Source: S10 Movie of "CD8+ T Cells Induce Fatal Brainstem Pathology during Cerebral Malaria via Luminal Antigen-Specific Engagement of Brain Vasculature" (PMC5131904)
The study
The authors infect mice with Plasmodium berghei ANKA, a model of cerebral malaria, and use two-photon microscopy through a thinned skull window in living, anaesthetised mice to watch immune cells in and around the blood vessels of the meninges and superficial neocortex.

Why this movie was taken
It is part of the description of how parasite-specific CD8 T cells behave at brain vessels on day 6 after infection. According to the matching figure, the mouse first received 10,000 naive OT-I CD8 T cells, which recognise an ovalbumin peptide and express mCerulean, then parasites expressing ovalbumin and mCherry. Green ("CTLs"): the OT-I cells. Red ("Blood Vessels"): Evans blue injected into the blood. The movie is a 3D reconstruction shown as a top view (xy, upper panel) and a side view (xz, lower panel). A circle, when present, marks the cell to follow. The clock reads hours:minutes, from 00:00 to 01:00; the frame interval is not stated. Scale bar 20 µm. A title card overlies the opening.

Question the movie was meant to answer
What does the circled T cell do over the hour, in position, shape and number, relative to the vessel?

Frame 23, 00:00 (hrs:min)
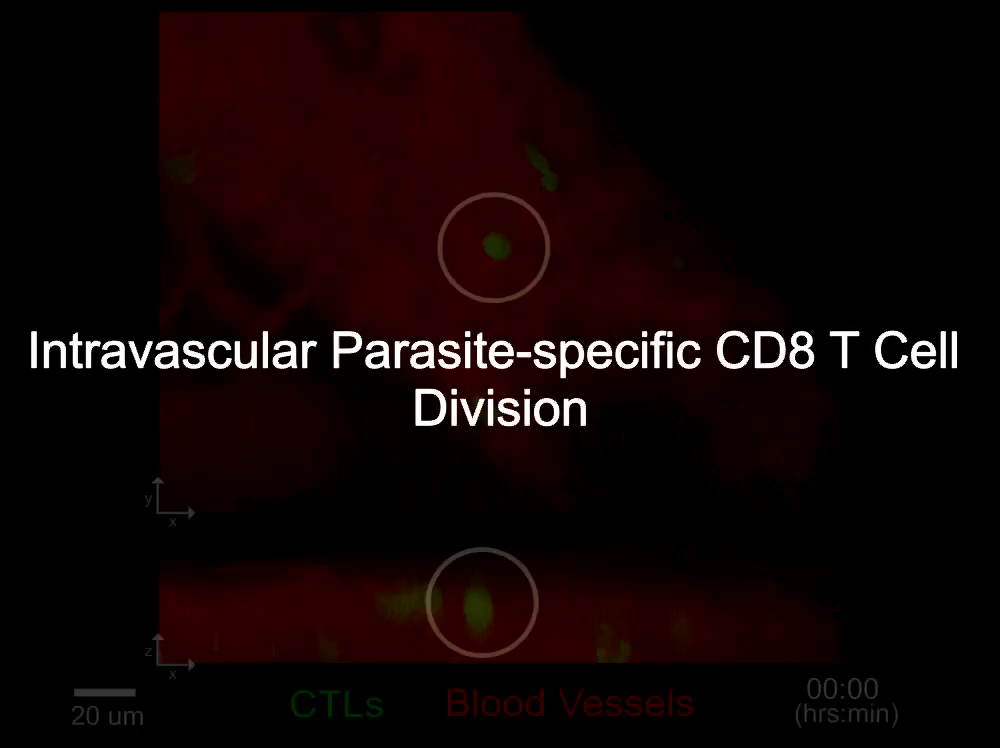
The system is a brain-surface blood vessel during experimental cerebral malaria, with parasite-specific CD8 T cells at its wall. Evans blue binds plasma albumin, so its signal marks the bloodstream and, where the barrier fails, leaked plasma; here it fills a broad space, probably a large meningeal venule. In this model, naive OT-I cells are known to be primed mainly in the spleen, where they multiply into effectors before entering the blood. By day 6 such cells can arrest on inflamed endothelium through integrins such as LFA-1 binding ICAM-1, and endothelium cross-presenting parasite antigen can engage their receptors. The movie asks whether a T cell at this site crawls, leaves, stays put or, as the title claims, divides.

At the start the circled OT-I cell is single and compact, about 9 µm across, with plasma dye around it in both views, which fits a position inside the vessel. Its height in the side view is probably exaggerated by poorer axial resolution. A neighbour is stretched to roughly twice that length, the shape of a crawling T cell. The circled cell's roundness could mean mitotic rounding, firm arrest or early death; mCerulean shows no chromosomes, so only its later behaviour can decide.

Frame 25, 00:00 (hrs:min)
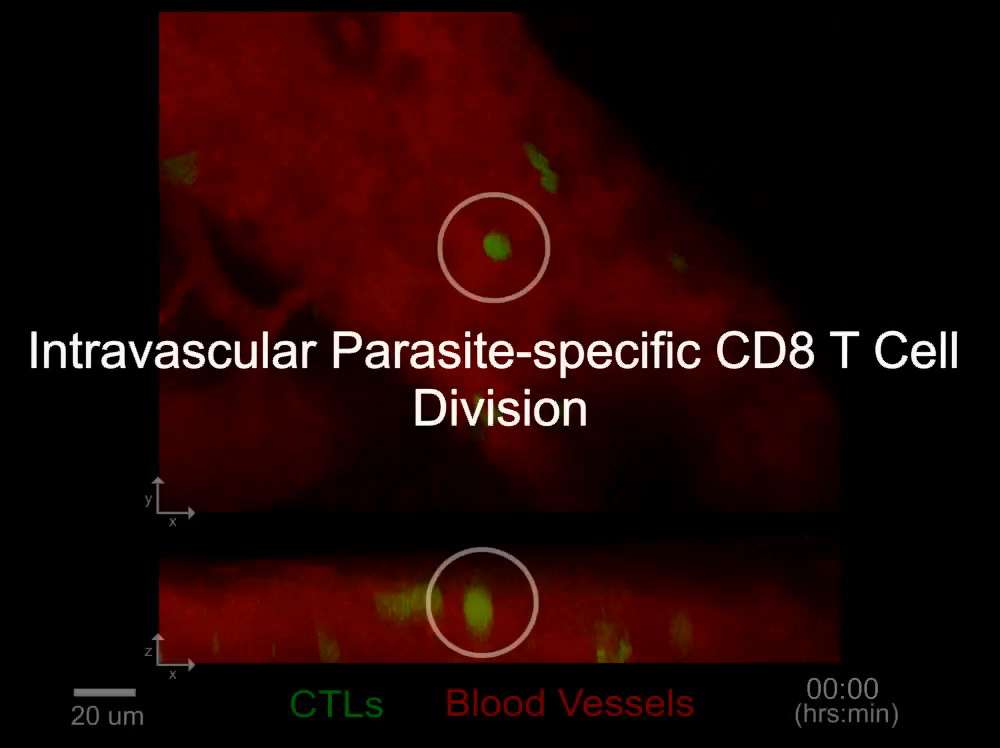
The T cells and vessel have not changed: the clock is still at 00:00 and the circled OT-I cell is still single, compact and in the same place. Dye and mCerulean brighten together only because the title is fading, so this is neither plasma leak nor reporter induction.

The clearer view shows that the circled cell is one of several OT-I cells at this site, lying at different depths in the side view, as expected if many effectors have gathered along inflamed endothelium by day 6. The elongated neighbour narrows at its middle. It could be a crawling cell with a trailing uropod, as earlier suggested, or two cells in contact, perhaps recent daughters; one time point cannot separate these. Dye-free gaps beside narrow dye-filled branches suggest that plasma is still largely confined there, which modestly supports an intravascular position for the circled cell.

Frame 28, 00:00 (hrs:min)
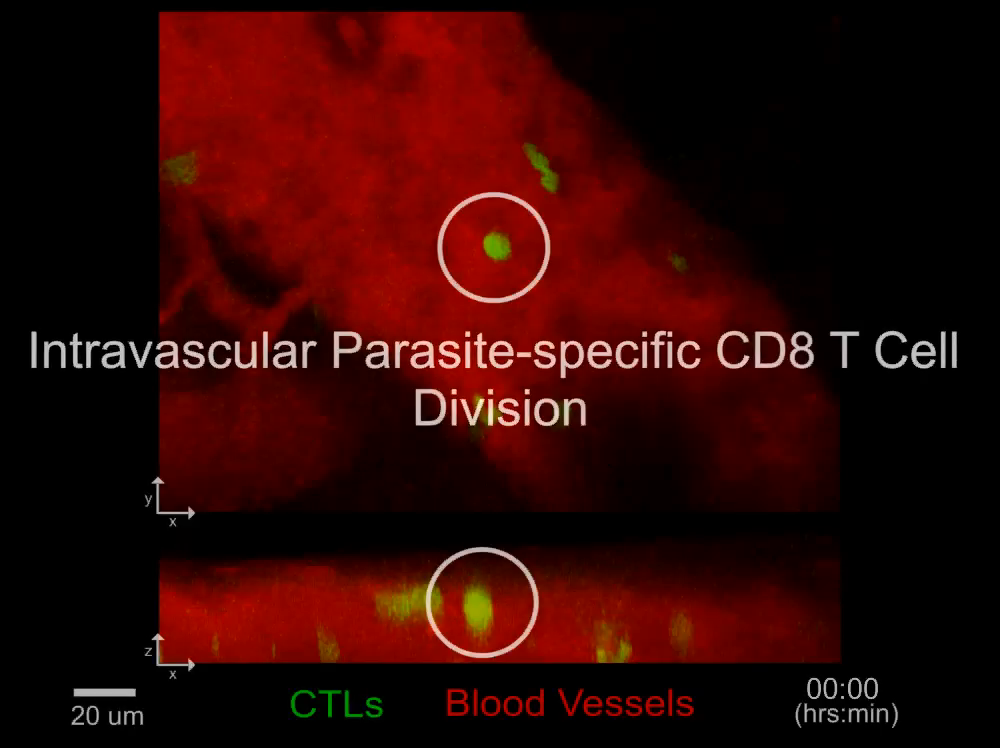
The T cells and vessel are still at the starting time point: the clock reads 00:00, the circled OT-I cell keeps its place and compact outline, and the joint brightening of dye and mCerulean is again only the title fading. This adds no evidence for arrest, crawling or division, because no biological time has passed.

The starting count does become firmer. The circled cell is one undivided body in both views. Another OT-I cell seems to touch its surroundings in the side view, but has no partner beside it from above, so it probably lies elsewhere along the axis that the side view collapses. A later pair of daughters would therefore need to appear in the top view too. The same overlap means that dye around the circled cell in the side view supports an intravascular position without proving it.

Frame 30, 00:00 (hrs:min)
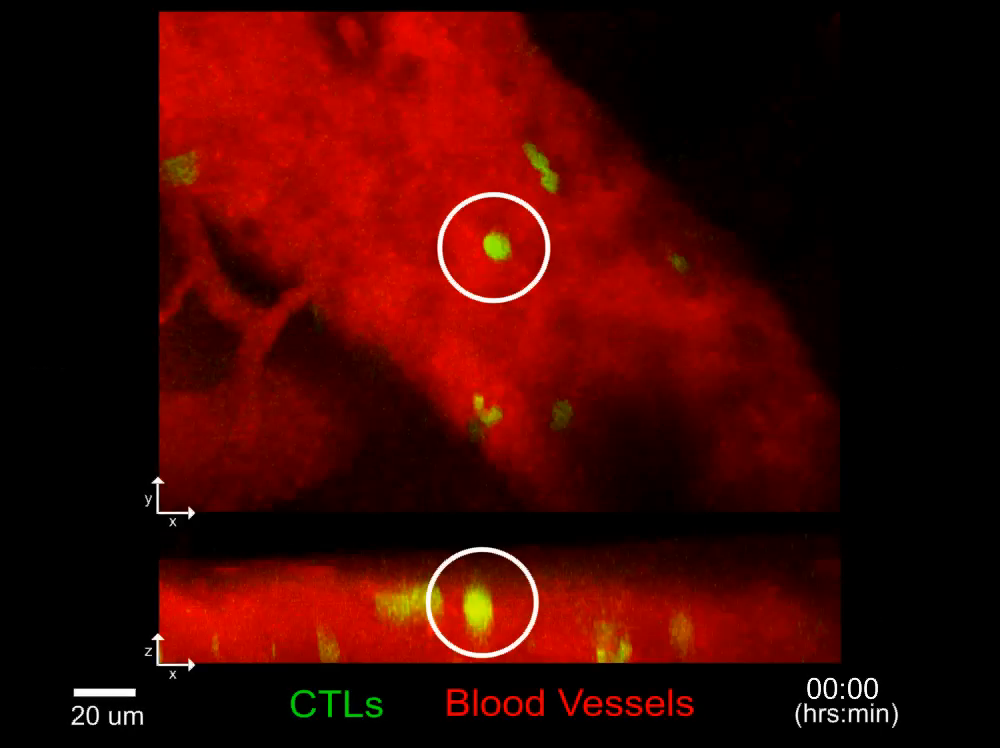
The T cells and vessel are still at time zero, so no crawling, division or leak has occurred; the circled OT-I cell remains single and compact. With the title gone, several OT-I cells are visible near one margin of the large vessel, some clustered and irregular in outline. This supports local accumulation of effectors, probably by adhesion to inflamed endothelium, though a still view cannot show whether they are arrested, crawling or passing. Narrow branches appear to join the large vessel, consistent with a venule collecting smaller vessels, but flow direction is not visible.

The circled cell's bright side-view neighbour is most likely the elongated cell that lies almost 30 µm away when seen from above. The side view does not look along one labelled axis; its horizontal direction runs obliquely, close to the vessel's length, so cells that are apart from above can appear side by side. The side view alone is therefore weak evidence for cell contacts or for an intravascular position.

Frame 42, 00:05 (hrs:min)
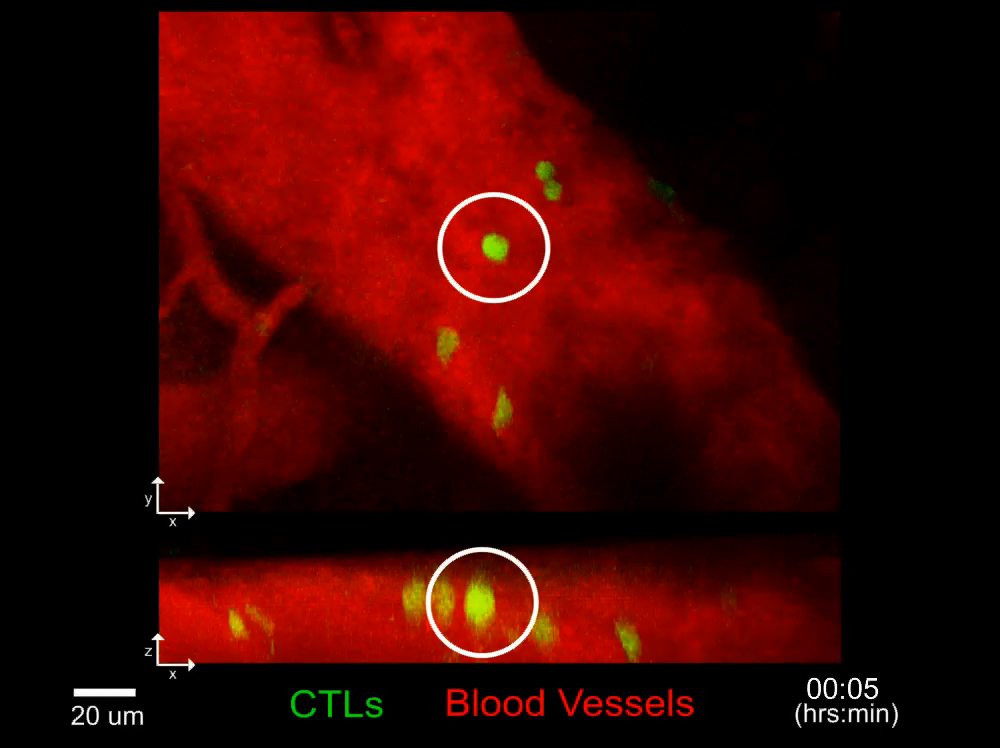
The circled OT-I cell holds one position for five minutes, still single and round, while other OT-I cells migrate. Near the vessel margin, the cluster comes apart; one cell covers about 26 µm at roughly 5 µm/min, a speed typical of T-cell crawling and far below free carriage by blood. The circled cell's stillness is therefore its own state: firm arrest or mitotic rounding both fit, while death is less supported because the cell stays smooth and bright.

The elongated neighbour shortens into two small, round, touching bodies. This favours two adjoining cells, possibly daughters completing cytokinesis, over one crawling cell with a uropod, but the preceding mitosis was not seen. The neighbour in the side view resolves into two bodies as well, so it is very probably this same pair, brought close to the circled cell because that view runs obliquely along the vessel.

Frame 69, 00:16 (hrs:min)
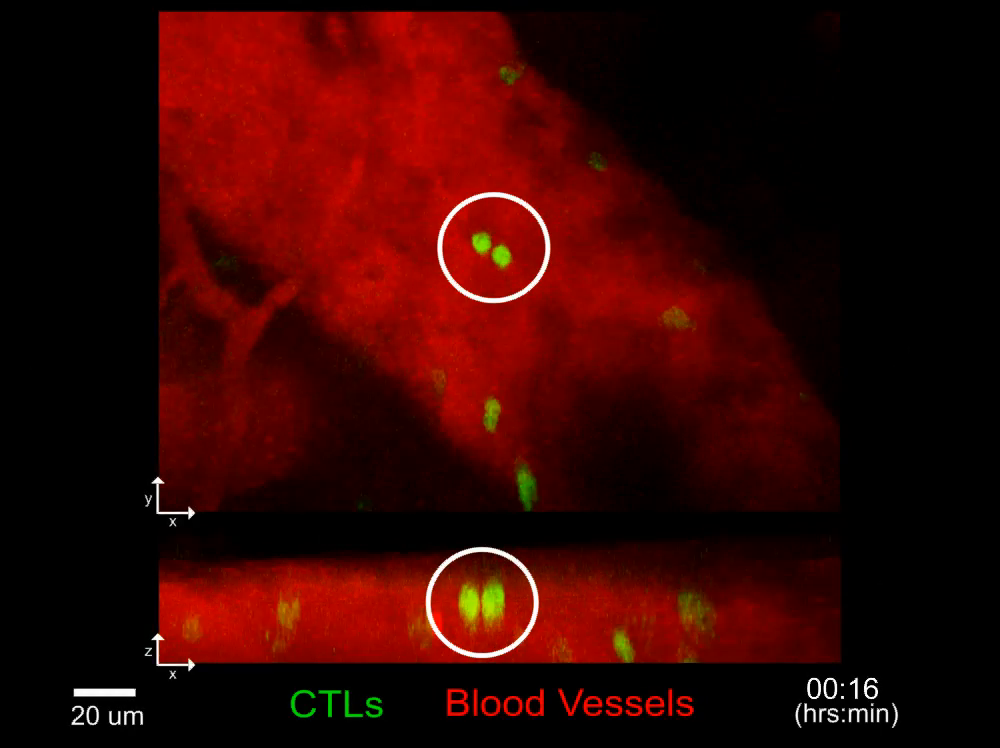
The circled OT-I cell divides at the vessel. It stays round and single through 00:08, is two-lobed at 00:10 and forms two separate bodies by 00:12. That pace fits anaphase elongation followed by an actomyosin ring pinching the cytoplasm, so the earlier roundness was very probably mitotic rounding. The daughters are similar in size, each smaller than the parent, equally bright, and lie about 8 µm apart on either side of its former position. Both views support division over apoptotic fragmentation or a cell arriving.

The daughters stay put through 00:16 with dye around them, while surrounding cells change position, so adhesion probably held through mitosis despite flow. Effector numbers can therefore rise locally as well as by recruitment. The cell probably committed to division hours earlier, so this does not show that local antigen triggered it.

The neighbouring pair becomes one elongated body by 00:07 and is gone in both views by 00:08, which weakens the idea that it was a second set of daughters. Loss of both within a minute is too abrupt for crawling and fits release into the blood, though a fall out of the imaged depth is also possible.

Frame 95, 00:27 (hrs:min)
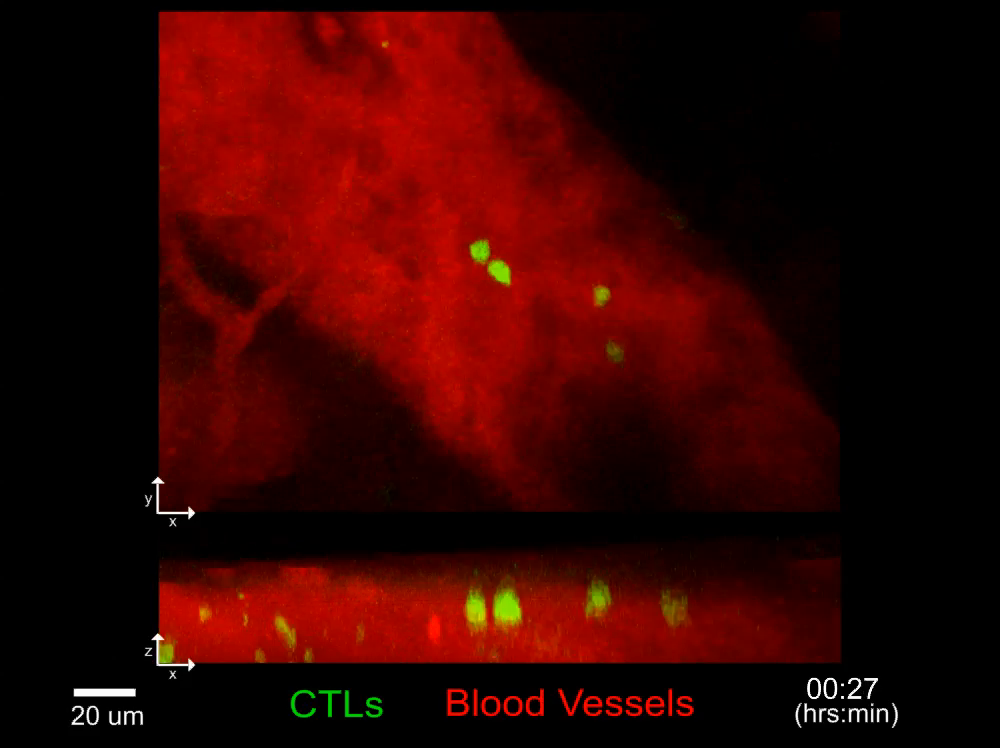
The two daughter OT-I cells stay adherent beside each other for about 15 minutes after separating, while other T cells crawl past them. One crawler approaches from the lower vessel margin at roughly 8 µm/min and touches a daughter at 00:21. Another seems to approach from the opposite side, pass the pair around 00:23 and continue beyond it. The brief third body is therefore most likely a visitor, not another division. Opposing paths at these speeds suggest active crawling on the wall rather than drift with the blood.

By 00:27 the pair has shifted only a few micrometres, perhaps partly by tissue drift, and one daughter has become longer and pointed. It is probably respreading and rebuilding a front and rear after mitosis, ahead of renewed migration. Both daughters remain bright and intact, which further weakens apoptosis. A thin midbody bridge could still link them, since mCerulean would not resolve it; shared attachment to endothelium could equally hold them together.

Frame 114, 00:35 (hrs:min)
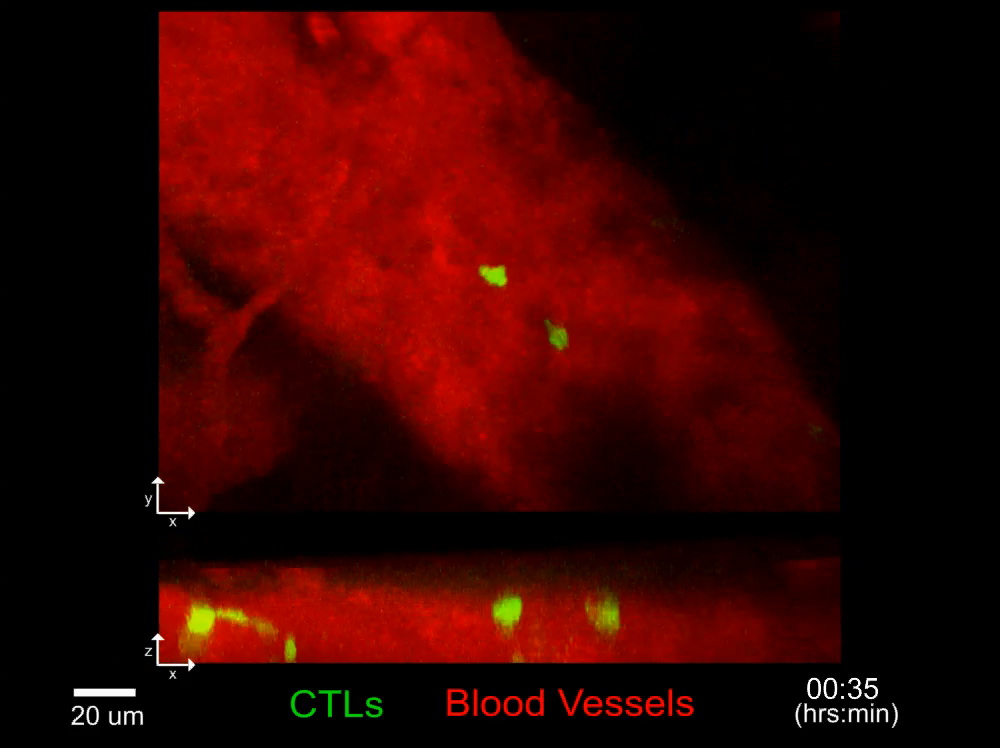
The two OT-I daughters finish their shared stationary phase and separate, as one resumes crawling. Through 00:29 they remain side by side. By 00:31 one has stretched into a wider front and narrow rear pointing back toward its sister, and by 00:35 it lies about 28 µm away. Its average speed of 4-5 µm/min, along the vessel's length, fits adhesion-dependent crawling on the wall, probably driven by actin at the front and myosin contraction at the rear. The narrow rear is probably a uropod, though a stretched midbody bridge could look similar; the later gap suggests that any bridge has broken.

The sister is not simply inert. It is drawn out to about 11 by 7 µm from 00:29 to 00:31, rounds up again at 00:32-00:33 as the other leaves, then becomes angular and shifts several micrometres, probably starting to move. The daughters therefore regain motility at different times. The crawler's dimming is not clear evidence of death or extravasation: it remains compact and over dye-filled vessel in both views, with no obvious plasma leak.

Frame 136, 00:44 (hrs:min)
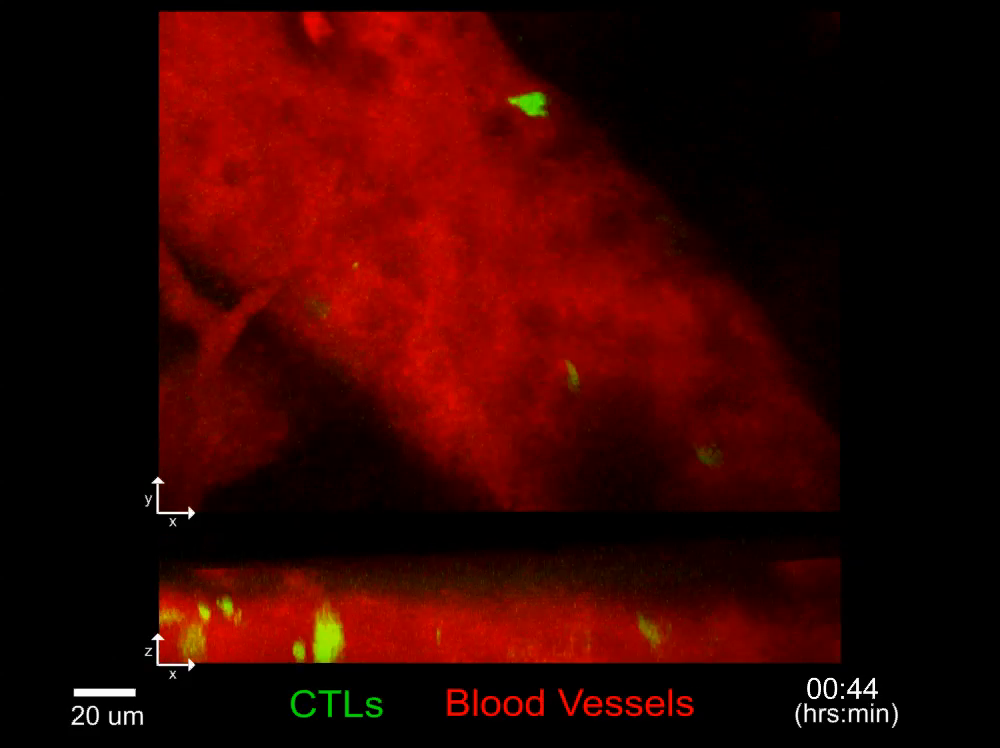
Both OT-I daughters are now crawling, so division at the vessel has yielded two motile cells. The sister that lagged at 00:35 barely moves for another minute, then stretches into a narrow, polarised shape and travels about 41 µm by 00:44, averaging 4-5 µm/min. It heads roughly the way its sister went, perhaps guided by flow, adhesion molecules or chemokine. It dims and brightens again while keeping its outline, which favours changes in shape or depth over death.

The first crawler covers about 30 µm before meeting an oncoming T cell at 00:40-00:41. They separate quickly, and the cell continuing forward is probably this daughter, although identity is uncertain after contact. Another T cell, with a trailing point, crosses near the opposite margin at roughly 14 µm/min, so speeds vary widely within one vessel. Neither daughter clearly leaves the vessel. In the side view, which runs obliquely along the vessel, the later-moving daughter remains within dye.

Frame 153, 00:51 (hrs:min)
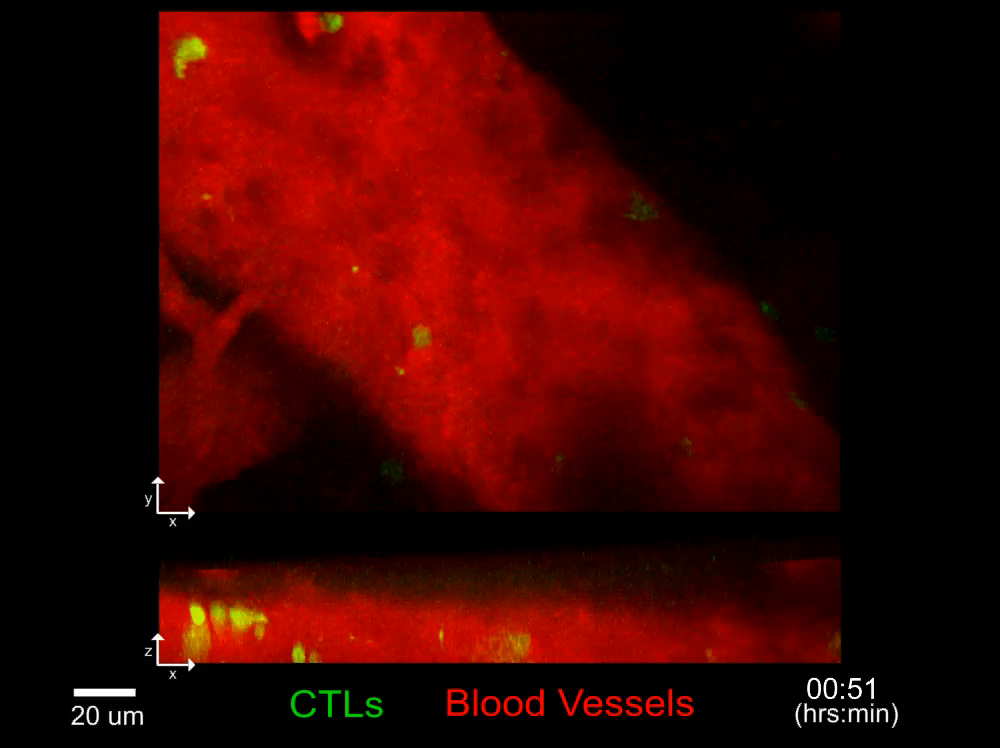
The two OT-I daughters now part ways, so their shared heading was temporary and nothing visible still joins them. The probable leading daughter turns across the vessel and travels about 35 µm to the opposite margin at roughly 5 µm/min, staying small and dim. The later-moving one continues about 18 µm toward the lower margin by 00:47, then fades to a trace that lasts until 00:49; a faint spot at 00:51, about 6 µm farther along the same line, is probably this cell. It probably moved deeper, but exit through the wall or death cannot be excluded.

Other T cells switch between moving and stopping. One travels about 35 µm by 00:48, then rounds and stays put, probably re-arresting; rounding alone does not predict mitosis. The bright crawler along the far margin fades after 00:45, probably below the imaged depth, since it lay at the floor of the side view. A separate faint cell at the far margin, about 80 µm from the leading daughter, also becomes more active. A bright cell enters at the field's edge by 00:50, so traffic also changes local numbers. Faint cells appear just outside the dye-filled vessel, but none is seen crossing, so extravasation remains unproven.

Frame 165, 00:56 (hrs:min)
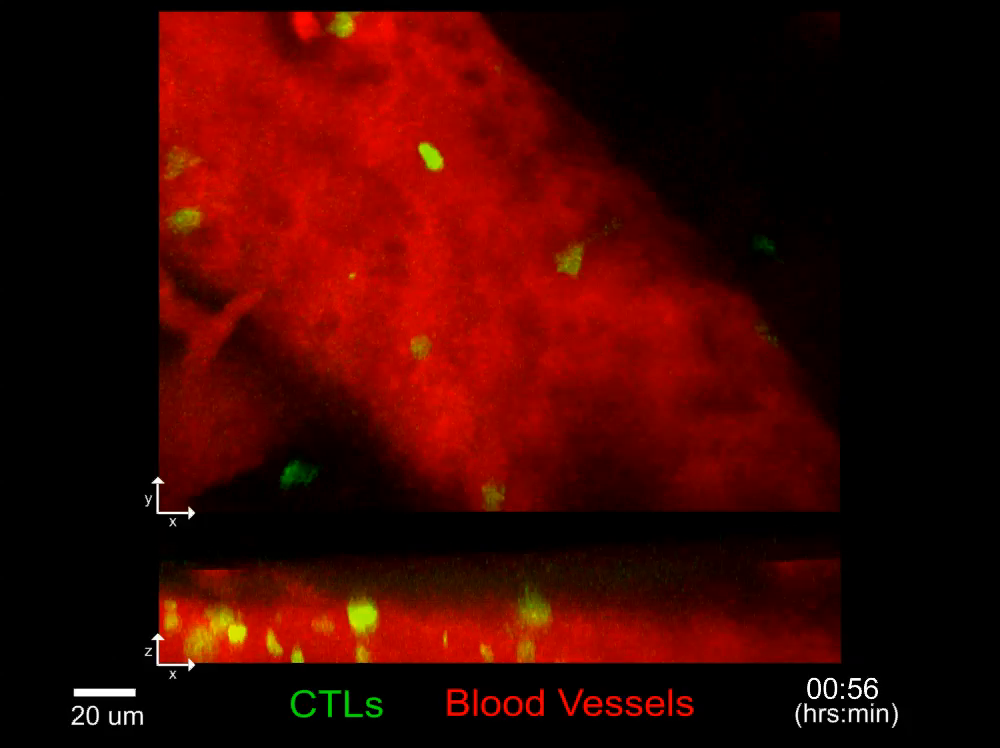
The OT-I cells keep patrolling the vessel, and no further division is visible. A cell that had lingered at the far margin turns into the dye-filled vessel and covers about 29 µm at roughly 6 µm/min. It ends broad in front, with a thin trail toward the margin that is probably its uropod. This is very probably a neighbour, because the leading daughter was about 80 µm away at 00:51. That daughter is more likely the faint body that creeps about 25 µm along the margin by 00:56, still moving but barely visible.

Other cells differ in tempo. A bright, pear-shaped crawler travels about 56 µm at 11 µm/min, while the rounded cell has now stayed put for about eight minutes without dividing, which favours arrest over mitosis. Two cells also appear in turn at the field's edge, by crawling in or arriving from the blood.

Another cell moves about 30 µm through the dye-poor gap beside the vessel. Its independent path suggests a T cell migrating outside the lumen, possibly in meningeal tissue. It is unlikely to be the later-moving daughter, whose faint track was about 55 µm away at 00:51 and probably continues as a cell crawling along the lower margin at about 5 µm/min. No wall crossing was seen.

